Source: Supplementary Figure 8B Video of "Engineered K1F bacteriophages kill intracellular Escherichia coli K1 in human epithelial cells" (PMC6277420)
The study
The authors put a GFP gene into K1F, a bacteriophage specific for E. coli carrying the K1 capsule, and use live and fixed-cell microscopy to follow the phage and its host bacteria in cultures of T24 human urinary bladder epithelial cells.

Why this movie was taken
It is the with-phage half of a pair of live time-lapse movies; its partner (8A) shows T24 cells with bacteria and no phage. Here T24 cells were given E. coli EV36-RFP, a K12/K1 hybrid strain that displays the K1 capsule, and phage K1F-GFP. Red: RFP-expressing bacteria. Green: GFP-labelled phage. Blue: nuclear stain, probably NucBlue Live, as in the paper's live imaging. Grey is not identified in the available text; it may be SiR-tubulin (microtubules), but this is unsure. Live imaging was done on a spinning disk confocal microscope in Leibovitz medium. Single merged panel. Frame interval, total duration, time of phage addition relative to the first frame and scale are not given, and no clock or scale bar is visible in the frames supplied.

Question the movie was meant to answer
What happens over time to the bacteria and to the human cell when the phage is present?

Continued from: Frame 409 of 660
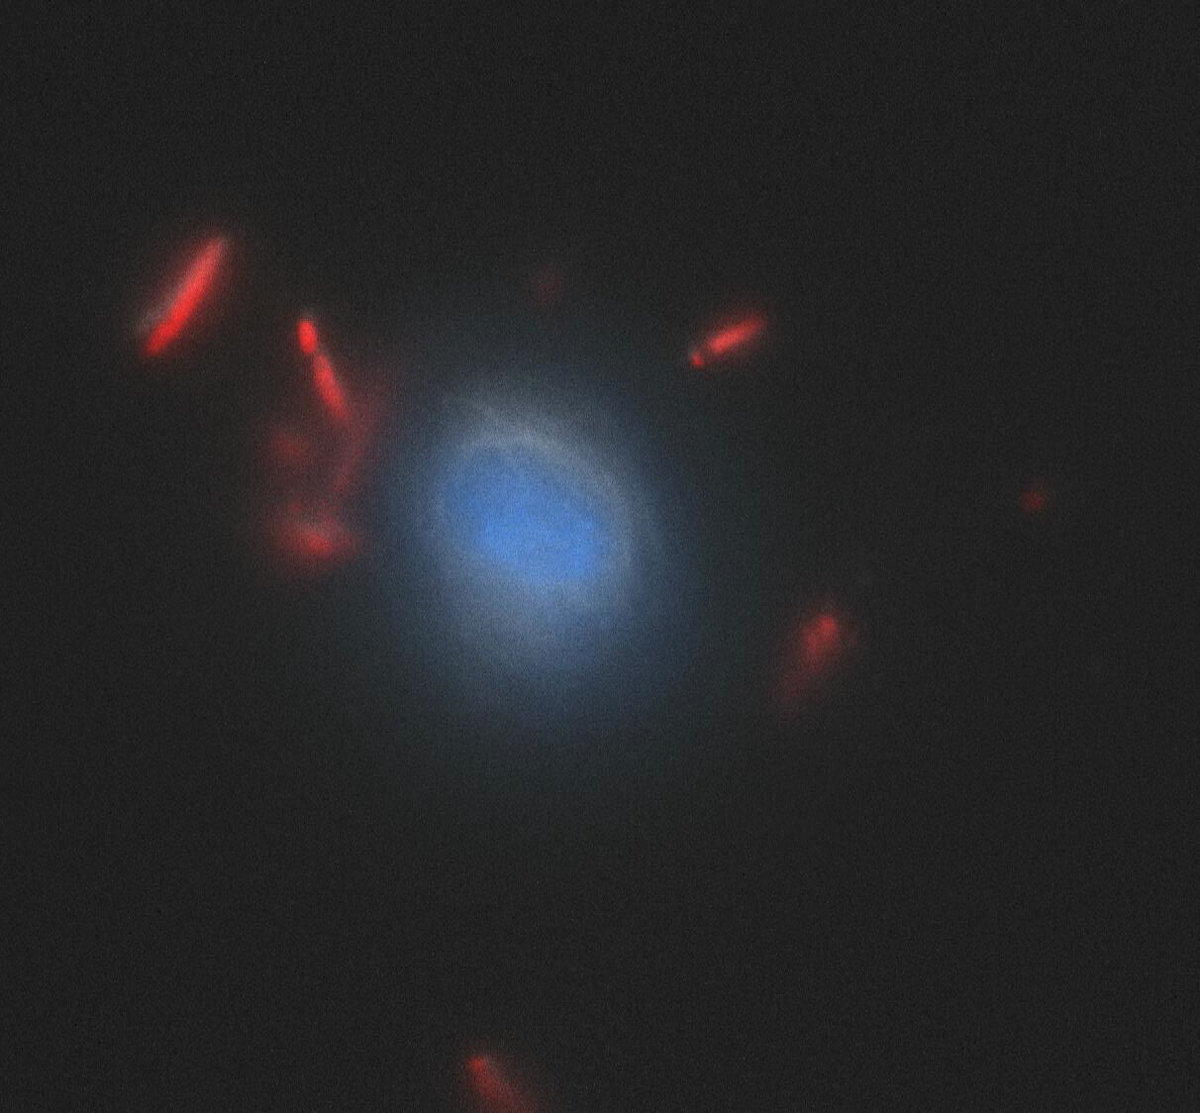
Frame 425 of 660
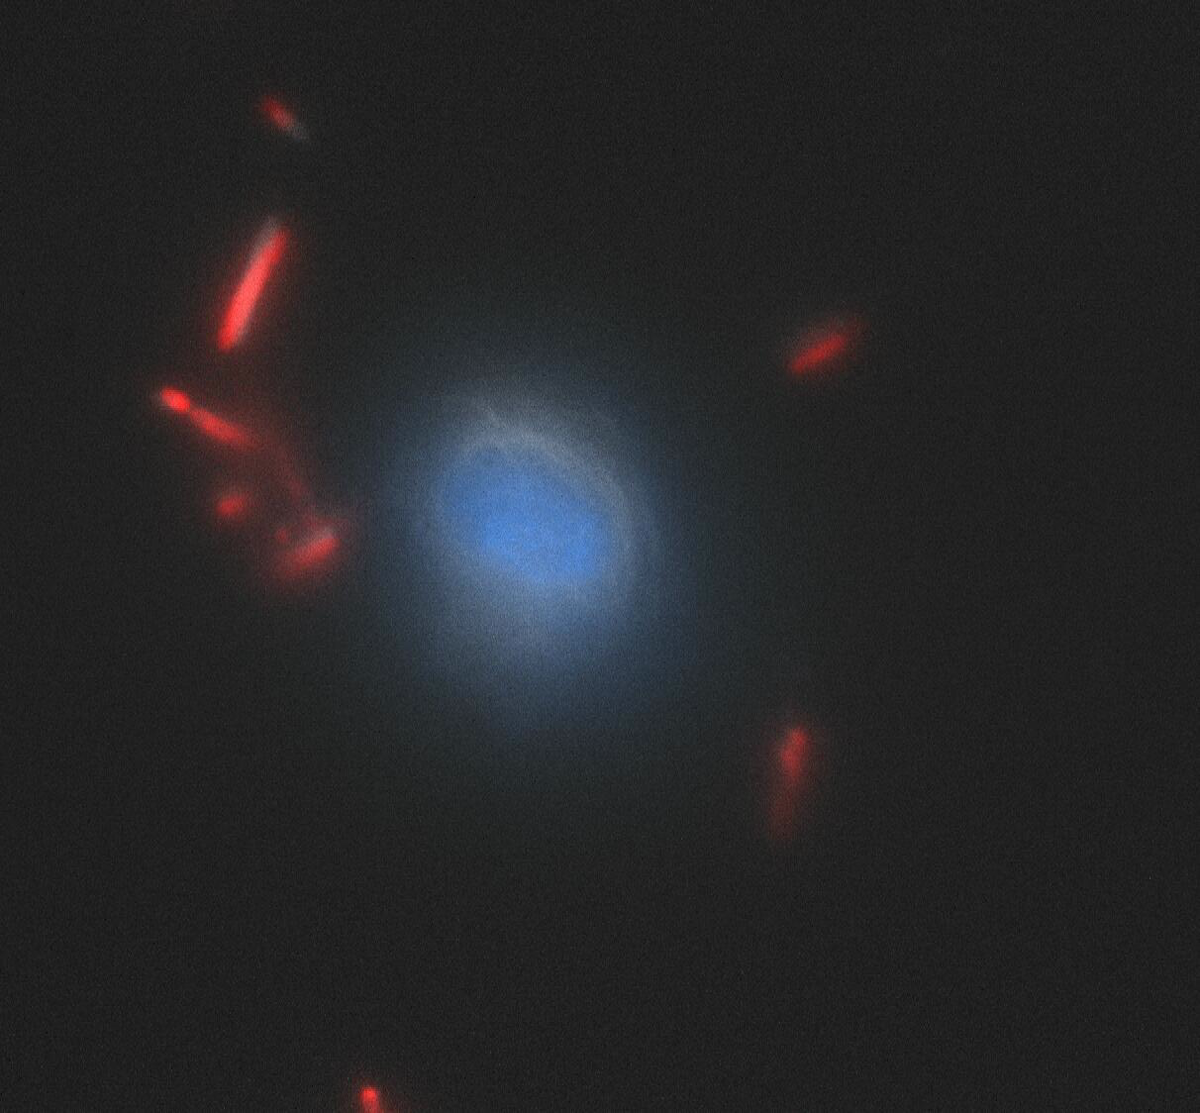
EV36 bacteria collide here without visibly sticking. The long rod swings round until its tip meets or overlaps the short arm of the T-shaped group, then turns away and separates, leaving both intact. Contact alone is therefore not enough to join two cells; the charged polysialic acid capsule would be expected to keep surfaces apart, though bacteria passing at different depths would look the same. Meanwhile the arm's end cell folds to one side, then the other, and straightens without detaching, as expected of a hinge at the pole.

The rod beyond the T24 cell turns roughly end over end, and its RFP gap with a small polar spot appears to turn with it. The gap therefore belongs to the bacterium, probably an off-centre septum cutting off a minicell-like end, though local cytoplasmic shrinkage is possible.

The faint round body sharpens into a compact, slightly oval spot about one rod-width across. That is clearly narrower than the rounded cell seen earlier, so it is a different bacterium, probably a rod seen nearly end-on. No clear K1F-GFP or lysis appears, and the T24 cell is unchanged.

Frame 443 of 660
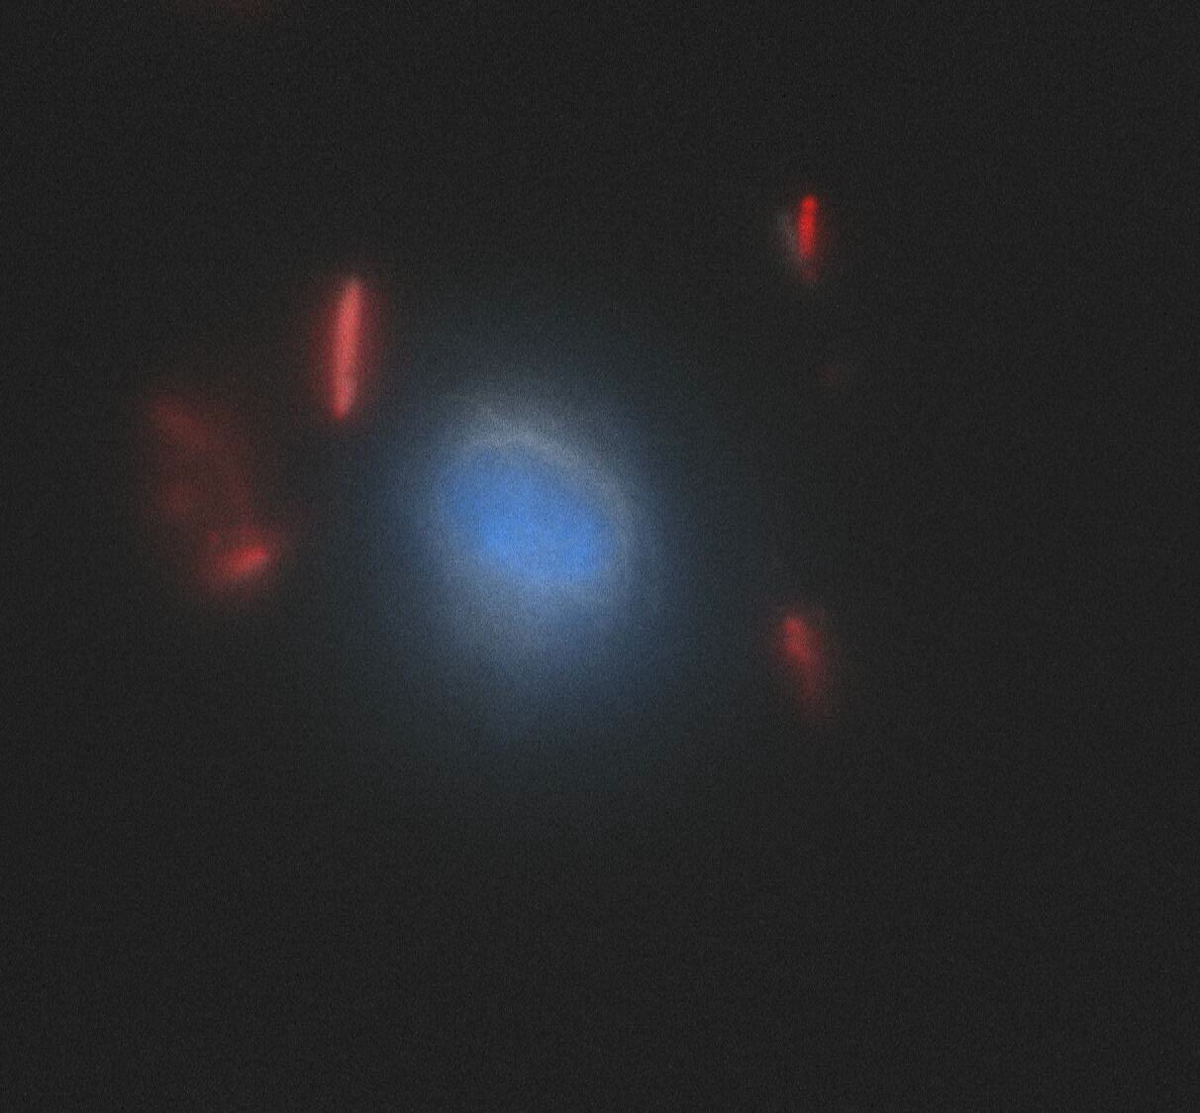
EV36's largest group appears to lose a cell, and nothing suggests that phage burst it. The short arm's hinged end cell becomes a faint, out-of-focus spot clearly apart from the tip and is then gone, while the remaining arm stays sharp over several views and is back to the length it had before that cell appeared. The end cell has most likely come loose and drifted out of focus; a separable link like this fits adhesion at the pole better than a shared septum. The group then tips out of focus beside the T24 cell: arm and companion spot blur into haze while the end rod stays brighter. Just before, the hazy long body briefly resolves as a thin, continuous line running past the arm, so the chain was still holding together.

The long rod rocks back and forth without hinging and drifts toward the T24 cell, but does not visibly attach. Beyond the T24 cell, a rod nearly vanishes and returns twice; if it is one bacterium, it has not lysed. A faint non-RFP fleck at its tip is too brief to call K1F-GFP, and may be an offset grey image. The T24 nucleus and fibres are unchanged.

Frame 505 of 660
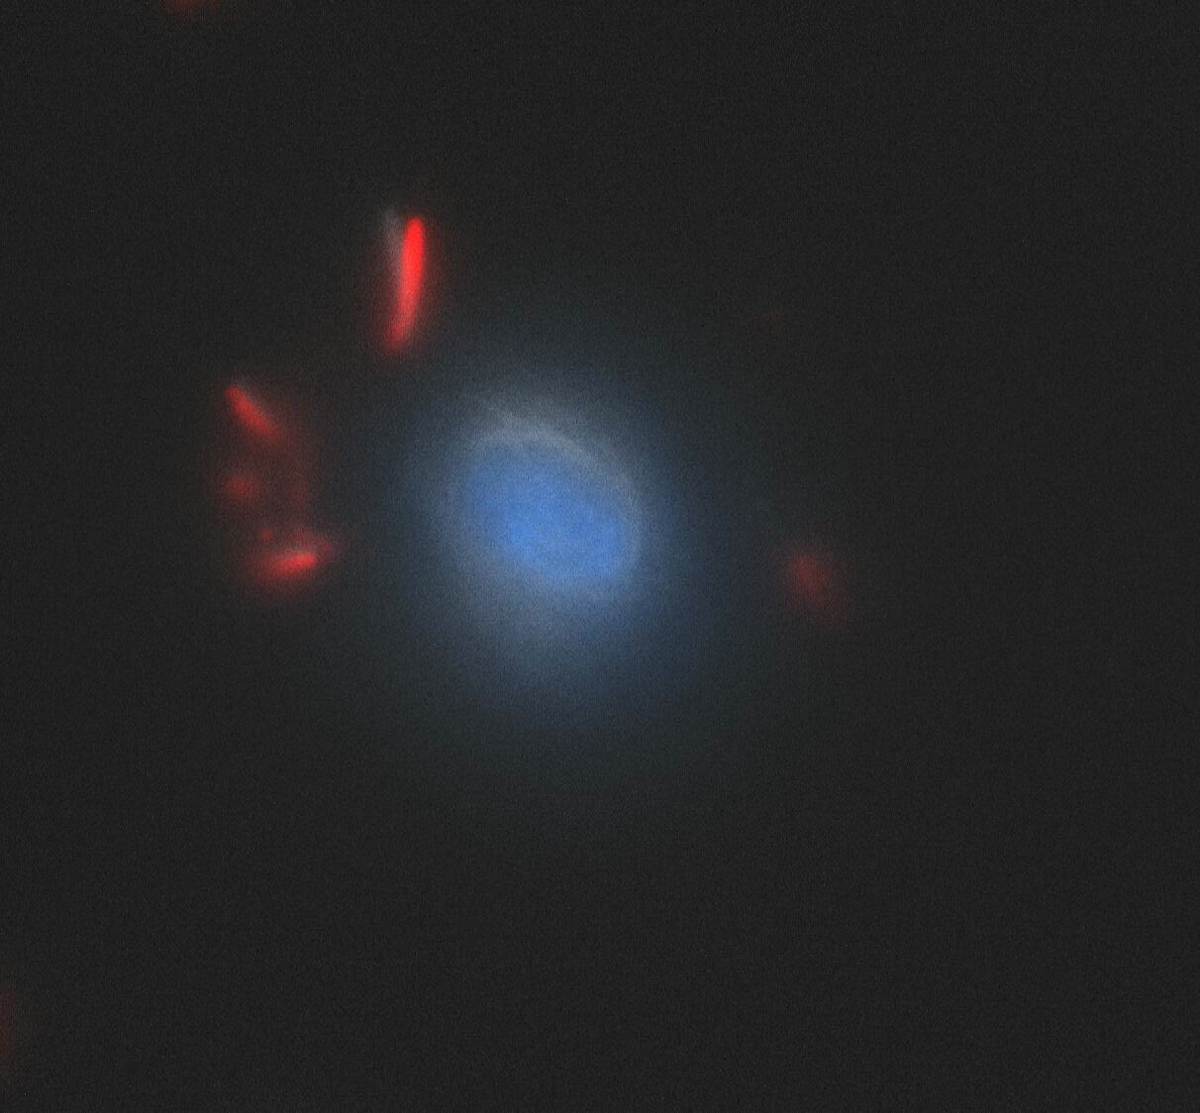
EV36's largest group is still holding together, and none of its visible members shows phage lysis. The T-shaped group's short arm and end rod sharpen again, and its long body briefly reappears as a thin, continuous line running from the end rod past the arm. The earlier dimming was therefore tilt, not RFP loss. The arm's small end cell does not return although the arm sharpens many times, which strengthens detachment.

The long rod nearly blurs out beside the T24 cell, then refocuses at full brightness and moves away, so the approach led to no attachment. Its outline now looks gently curved, so it may be slightly bent rather than perfectly straight. Its greatest visible length is unchanged since it first crossed the field, so it shows no measurable growth.

The rod beyond the T24 cell quickly leaves the field, still showing a small polar spot beyond an RFP gap if it is the same bacterium. That persistence favours an off-centre septum, and its loss from view is movement rather than killing. No clear K1F-GFP appears, and the T24 nucleus and fibres remain intact.

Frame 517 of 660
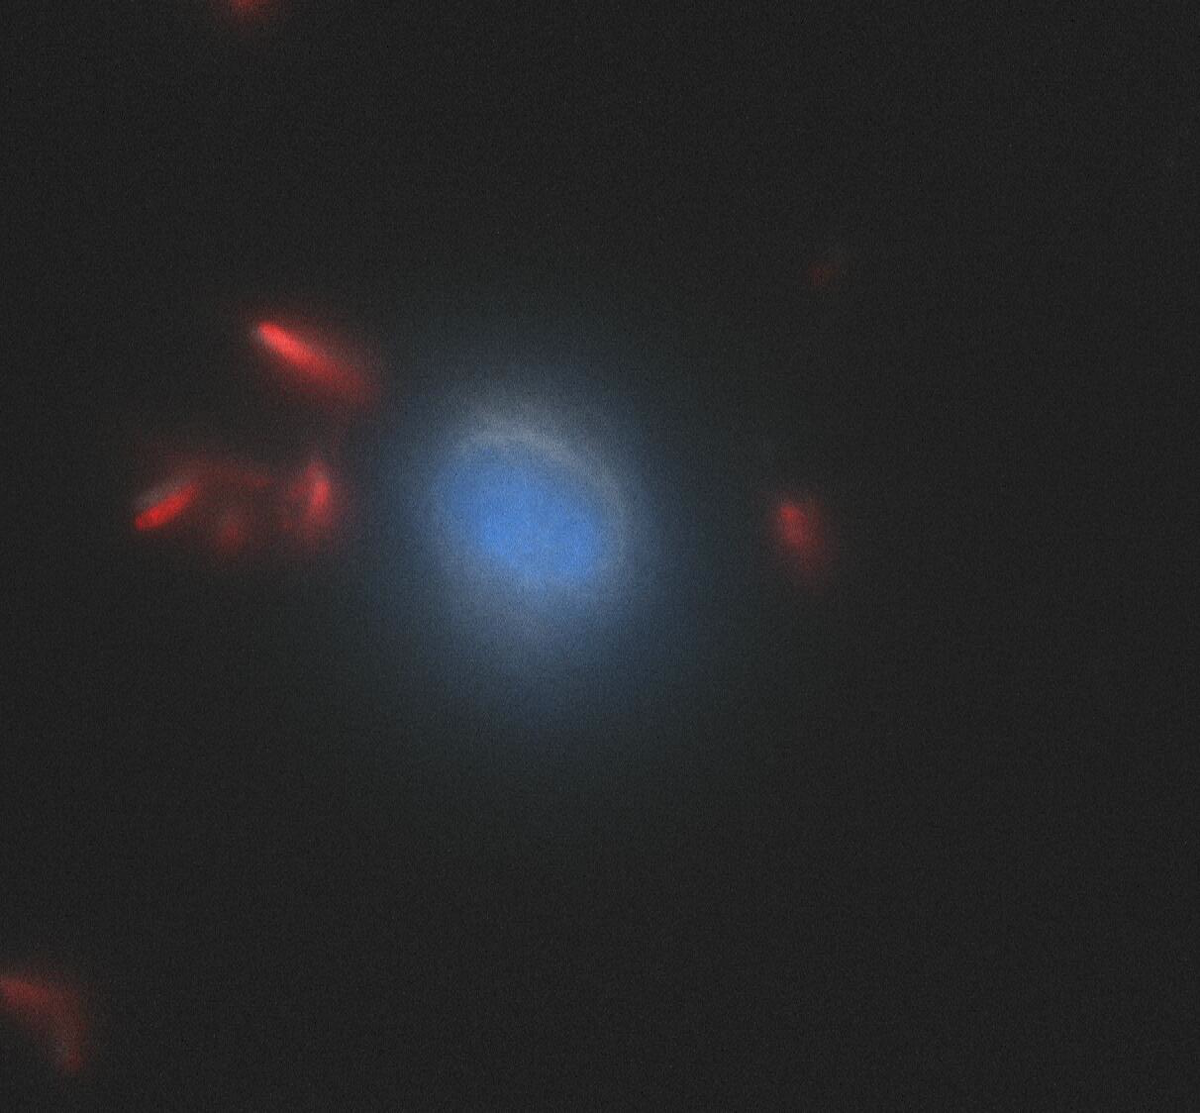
EV36's largest linked group turns through nearly a right angle as one body, showing that its cells are still joined and that phage has not broken it up. The thin long body again bridges the end rod and short arm. A faint round spot keeps its place between them throughout the turn, so it is probably a member of the group, perhaps a cell pointing along the line of sight. When sharp it is only about one rod-width across, so it is not the broad rounded cell seen earlier. Small RFP specks beside the end rod turn with the group; they could be minicells or debris held to it. At least one was there before the arm lost its end cell, so it is not that cell.

The long rod shrinks to a short haze, then regains its full length and brightness, so even a near-complete fade can come from tilt without lysis. Its gentle curve recurs in different orientations, suggesting a truly bent filament.

A blurred, bent body enters from the edge, probably another linked pair or chain. No clear K1F-GFP appears, and the T24 nucleus and fibres remain intact.

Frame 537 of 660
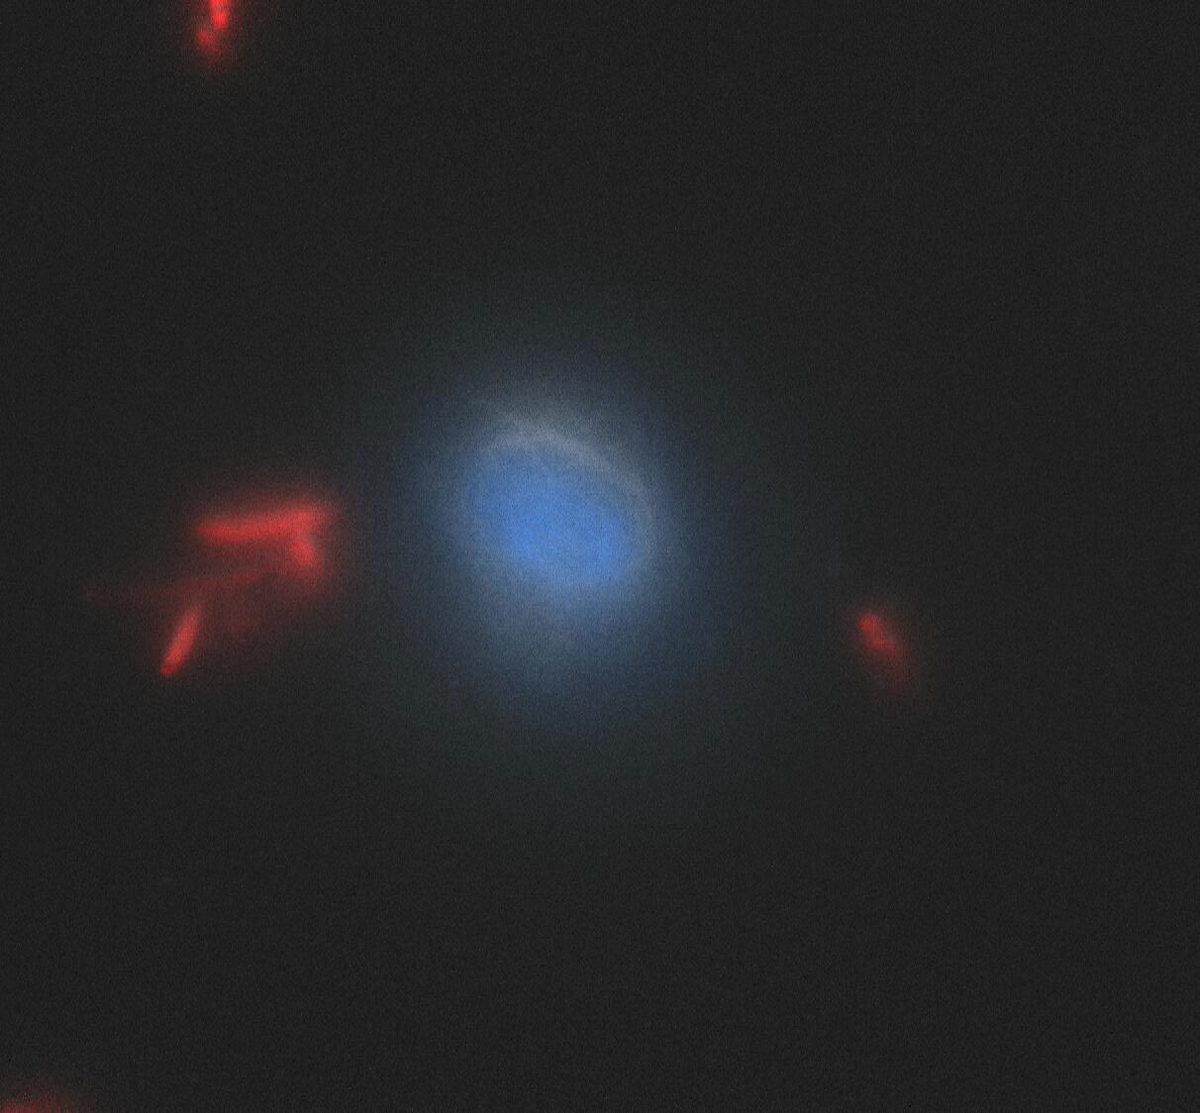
EV36's long rod may now be sticking to the largest linked group, which contact alone did not achieve before. The rod swings in past the short arm beside the T24 cell, crosses the group's end rod, and then swings round so that the two meet in an angled junction near one end. Unlike after the earlier collision, the junction holds as both tilt and drift. Adhesion could explain that, perhaps helped if K1F's endosialidase is trimming the capsule, but that is a guess; overlap at different depths or shared drift remains possible, as other bacteria drift similarly.

The thin body still links the group's end rod toward the arm. The bent chain turns into an arch without breaking, then drifts out of view, while a bright segmented body enters from another edge. Neither movement shows lysis, and no clear K1F-GFP appears.

The T24 nucleus and fibres jump sideways, back, and out again without deforming, and the bacteria share these jumps. They are movements of the stage or image, not of the cell, which shows no visible sign of death.

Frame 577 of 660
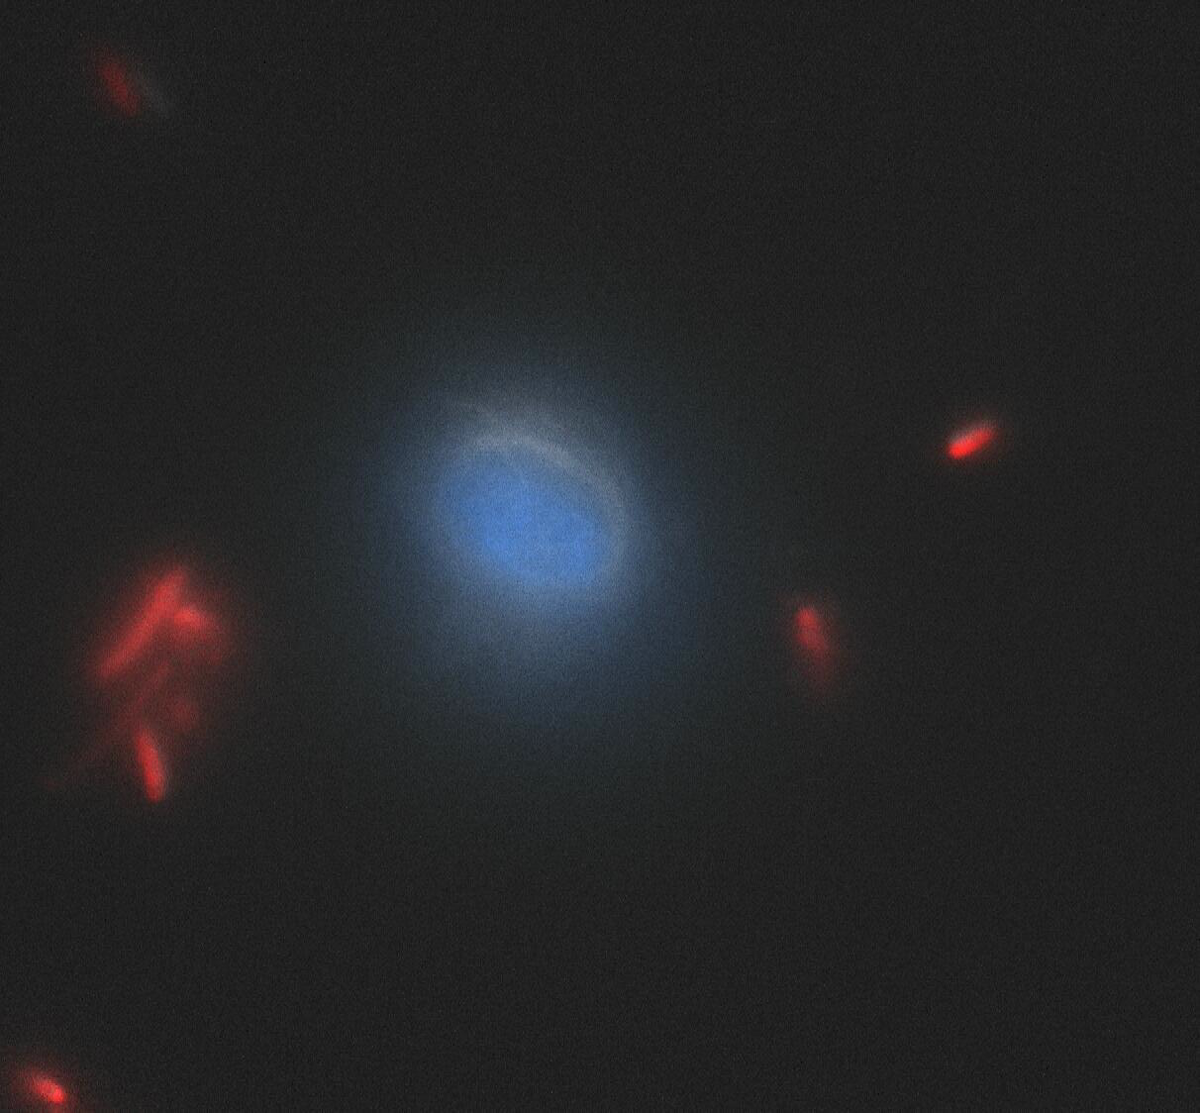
EV36's long rod has most likely joined the largest linked group, because it now turns as part of it. The rod, the end rod and the short arm rotate together one way, swing back, then turn further the first way as the group moves away from the T24 cell, and the angled junction between long rod and end rod holds throughout. Overlap at different depths or shared drift would not readily keep that arrangement through reversals, so adhesion after contact is now the stronger reading. Groups can therefore grow by capture; what makes the surface sticky is unknown, and capsule trimming by phage is still a guess. The group's thin long body reappears as a straight line ending in a small bead, so the original chain is also intact.

A short rod arriving beyond the T24 cell fades almost completely, then a bright rod appears nearby, more likely refocusing than lysis. No clear K1F-GFP appears.

The T24 nucleus and fibres shift once more together with the bacteria, again stage movement, and are otherwise unchanged.

